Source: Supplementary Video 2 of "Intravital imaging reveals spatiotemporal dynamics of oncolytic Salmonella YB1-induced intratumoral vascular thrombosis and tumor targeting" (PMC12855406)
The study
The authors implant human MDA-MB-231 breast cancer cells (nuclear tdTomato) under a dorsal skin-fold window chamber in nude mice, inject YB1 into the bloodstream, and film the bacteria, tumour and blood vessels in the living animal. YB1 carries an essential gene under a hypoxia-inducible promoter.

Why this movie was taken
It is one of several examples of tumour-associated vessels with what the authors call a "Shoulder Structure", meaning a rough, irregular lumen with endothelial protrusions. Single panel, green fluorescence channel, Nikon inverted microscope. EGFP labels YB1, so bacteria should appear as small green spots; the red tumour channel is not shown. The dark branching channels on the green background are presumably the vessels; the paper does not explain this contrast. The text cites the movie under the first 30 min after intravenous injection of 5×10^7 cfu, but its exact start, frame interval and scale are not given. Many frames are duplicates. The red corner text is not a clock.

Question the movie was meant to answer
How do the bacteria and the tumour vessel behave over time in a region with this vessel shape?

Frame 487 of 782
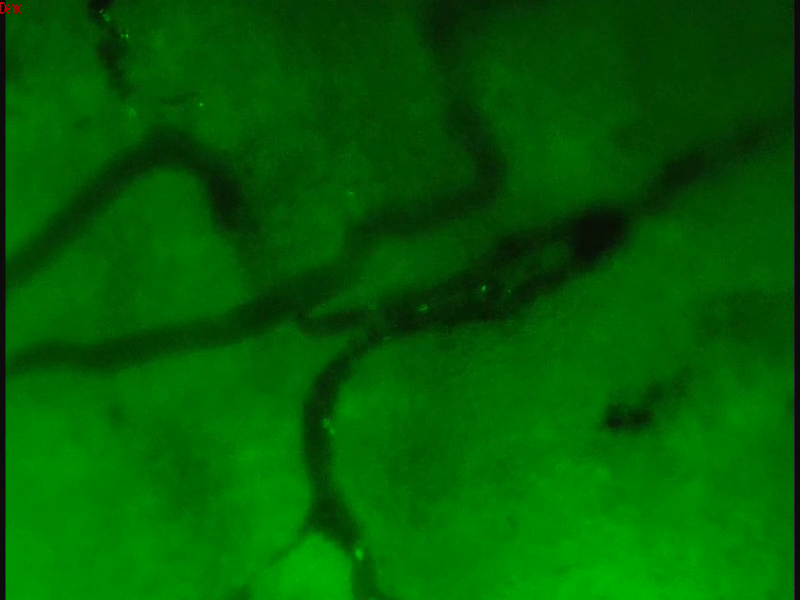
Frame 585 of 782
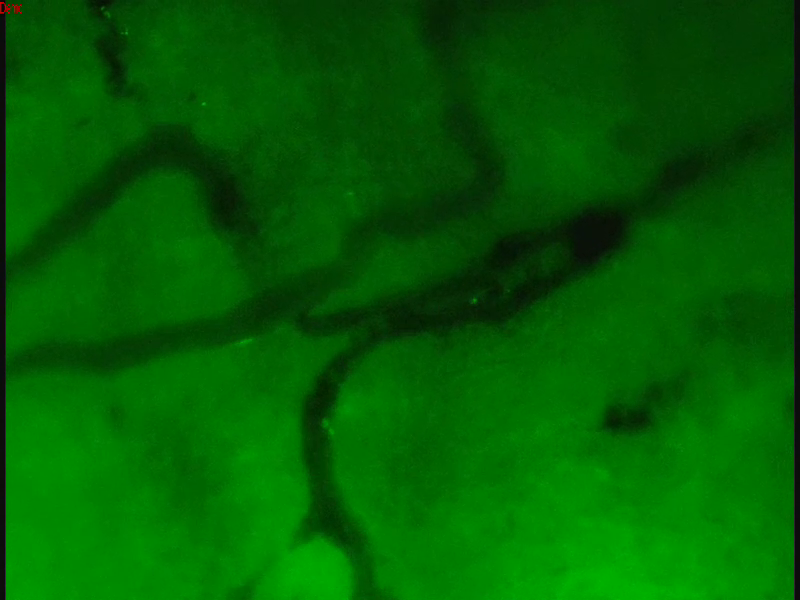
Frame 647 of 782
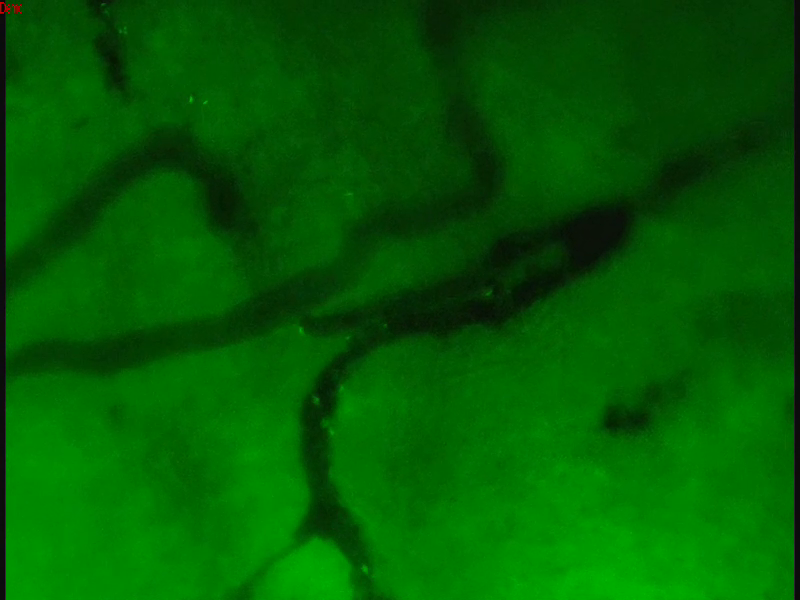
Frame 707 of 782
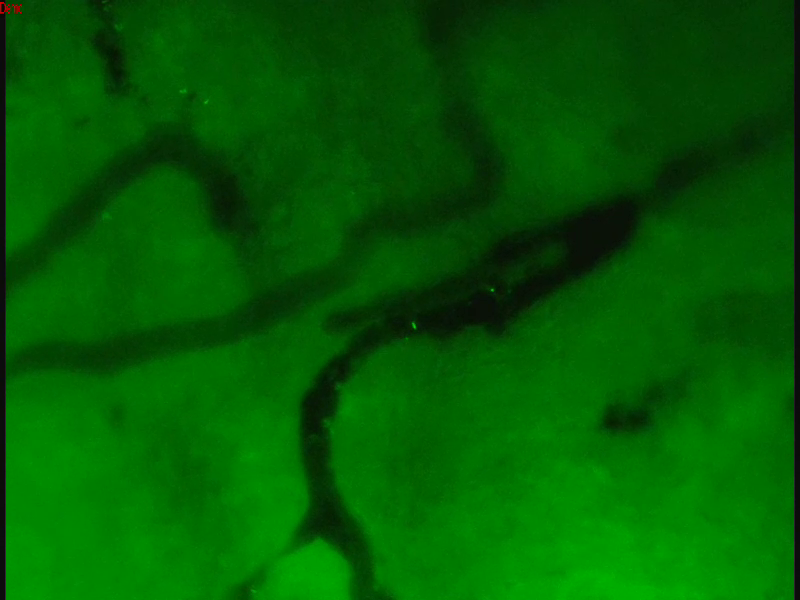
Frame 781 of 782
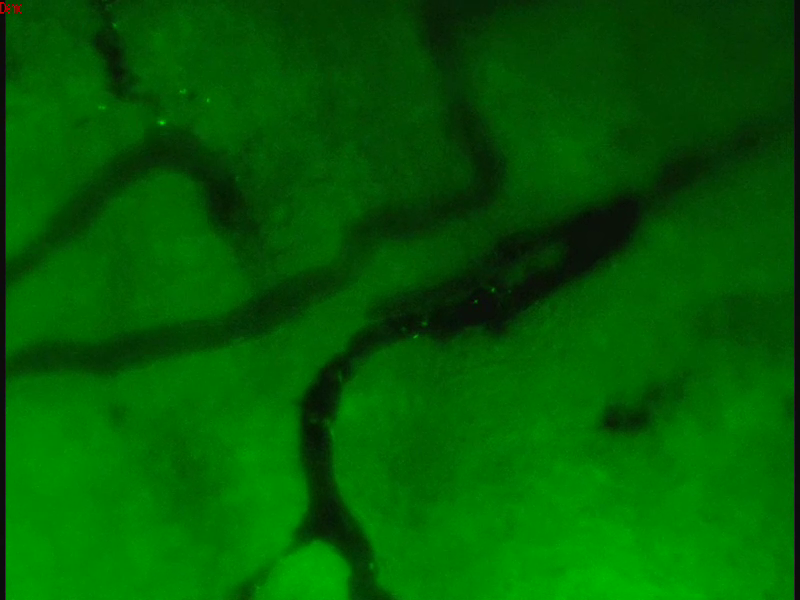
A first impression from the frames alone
One tumour vessel loses flow locally, and its lumen darkens against the flow direction. Seen: YB1 that earlier crossed the curved branch in a few images can later be followed step by step, and separate bacteria slow together and nearly stop after about 721. The ragged segment darkens first (half-change near 630), then the branch and fork (near 675-690), while the upper, arched and lower-left vessels change little. Established: tumour vessels can show intermittent flow and stasis without bacteria. Inference: outflow near or beyond the swelling becomes obstructed and red cells pack back toward the inlet. A clot, leukocytes, compression or lost driving pressure could each cause it. Whether YB1 contributes is unknown, but arrest within a bacterial delivery movie matters because it both traps bacteria and should deepen hypoxia.

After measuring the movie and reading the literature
A tumour vessel's outlet fails; blood backs up
In one filmed tumour vessel the blood slows until it almost stops while five neighbouring vessel sites barely change in brightness: its hairpin exit separates from the draining vessel and the channel darkens, probably as red cells crowd together, but the cause is unknown.

What could not be tested comes first: there is no clot, leukocyte, plasma or red-cell label and no vehicle-injected movie. Cause, mechanism and any role of YB1 are open. Everything below concerns one vessel in one movie.

Bacteria serve as flow tracers. Three that cross the branch between frames 499 and 561 move at roughly 15-29 px per file frame. From about 621 bacteria can be followed step by step. All three followed ones slow; two reach under 0.1 px per file frame by 740, and the third slows from 2.2 to 1.0 before it merges with a fixed spot. They do not slow identically: the upstream one stays faster. Red-cell texture also becomes more persistent in the branch (0.14 to 0.73) and segment (0.22 to 0.63), though one of five control sites rises too. The simplest reading is that blood itself is slowing almost to a stop.

The path then darkens: segment 40 to 18, branch 59 to 34, fork 101 to 51, against changes of at most 10% at five control vessel sites. The segment tends to lead, but three branch points and one fork measure do not fit a clean front. The swelling was already black and says nothing.

The first reader placed the obstruction near or beyond the swelling. The visible exit lies elsewhere. One bacterium is followed continuously out through a thin hairpin limb at 521-533, with about two partial tracks later. That limb detaches at about 641-681 and its dark edge withdraws 78 px. Outflow failure with red-cell packing is the best inference, at about 0.65. Against the gap as the trigger, speed had nearly halved before it was visible. Whether blood inside the limb reverses is not established, because shuffled data gave similar contrast.

Of five other movies, Video1 shows a related event: a clump darkens and its feeder creeps, but that feeder brightens, the opposite of here. Two show nothing comparable and two cannot be judged.

The paper claims tumour-vessel thrombosis in general. Fig 5A is this movie and its last panel shows the dark branch and short limb, but only a bacterium is marked; Fig 8B shows another vessel disrupted at 30 min, while Fig 6A shows healthy tumour circulation within 120 min. PMC2858664 already describes rapid selective arrest and reversed venous flow after photodynamic treatment. What remains new is a measured sequence in one vessel: a new case of a known kind.

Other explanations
As initiating causes, all untested:
1. Thrombus at the hairpin neck or in the segment (the authors' claim): fits progressive slowing; no fibrin or platelet marker. About 0.35.
2. Lost driving pressure or rerouting, ordinary intermittent tumour flow: fits smooth slowing that begins before the gap; needs no bacteria. About 0.4.
3. Compression or constriction of the limb: a collapsed and a plasma-filled limb look equally bright, and an edge can move inward by collapse. About 0.15.
4. Leukocyte plug: invisible in this channel. About 0.1.

As explanations of the whole observation: focus, drift, bleaching or display scaling, about 0.02, since controls and fixed features stay nearly level. Haemorrhage is unlikely because darkening stays within the vessel outline.

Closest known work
PMC12855406 (opened): same movie and general occlusion claim; lacks the kinetics and the exit-limb sequence.

PMC2858664 (opened, passages), nearest outside: after light-activated treatment, intravital imaging shows clotting and feeding-artery arrest in about 60 s, direction changes and reversed flow in draining veins, nearby normal vessels spared; it cites older reports of alternating and reversed tumour flow. Left as new: a measured sequence in one vessel in a bacterial-delivery movie, with slowing, exit-limb detachment and darkening of the feed path. Arrest and reversal themselves are not new.

PMC2724709 (opened, passages): Salmonella in CT26 tumours, bacteria in vessels at 30 min, TNF-alpha-linked haemorrhage over hours; no live single-vessel flow.

PMC9800738 (search result only, not opened): antivascular ultrasound.

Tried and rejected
Drift, focus and bleaching as causes. Greedy tracking jumped between spots; replaced by tracks anchored by eye, which guide the fit. Flicker index mixed with passing bacteria, not used. T3 after about 711 dropped because it merges with a fixed spot. Interior reversal in the exit limb: not separable from shuffled data; peak tracking of a feature there was inconsistent. A strict darkening front: not upheld at the fork or at three branch points. Videos 3 and 5 maps confounded. Searches for plasma-loss packing and bursts in tumour vessels found nothing close, within titles and abstracts only.

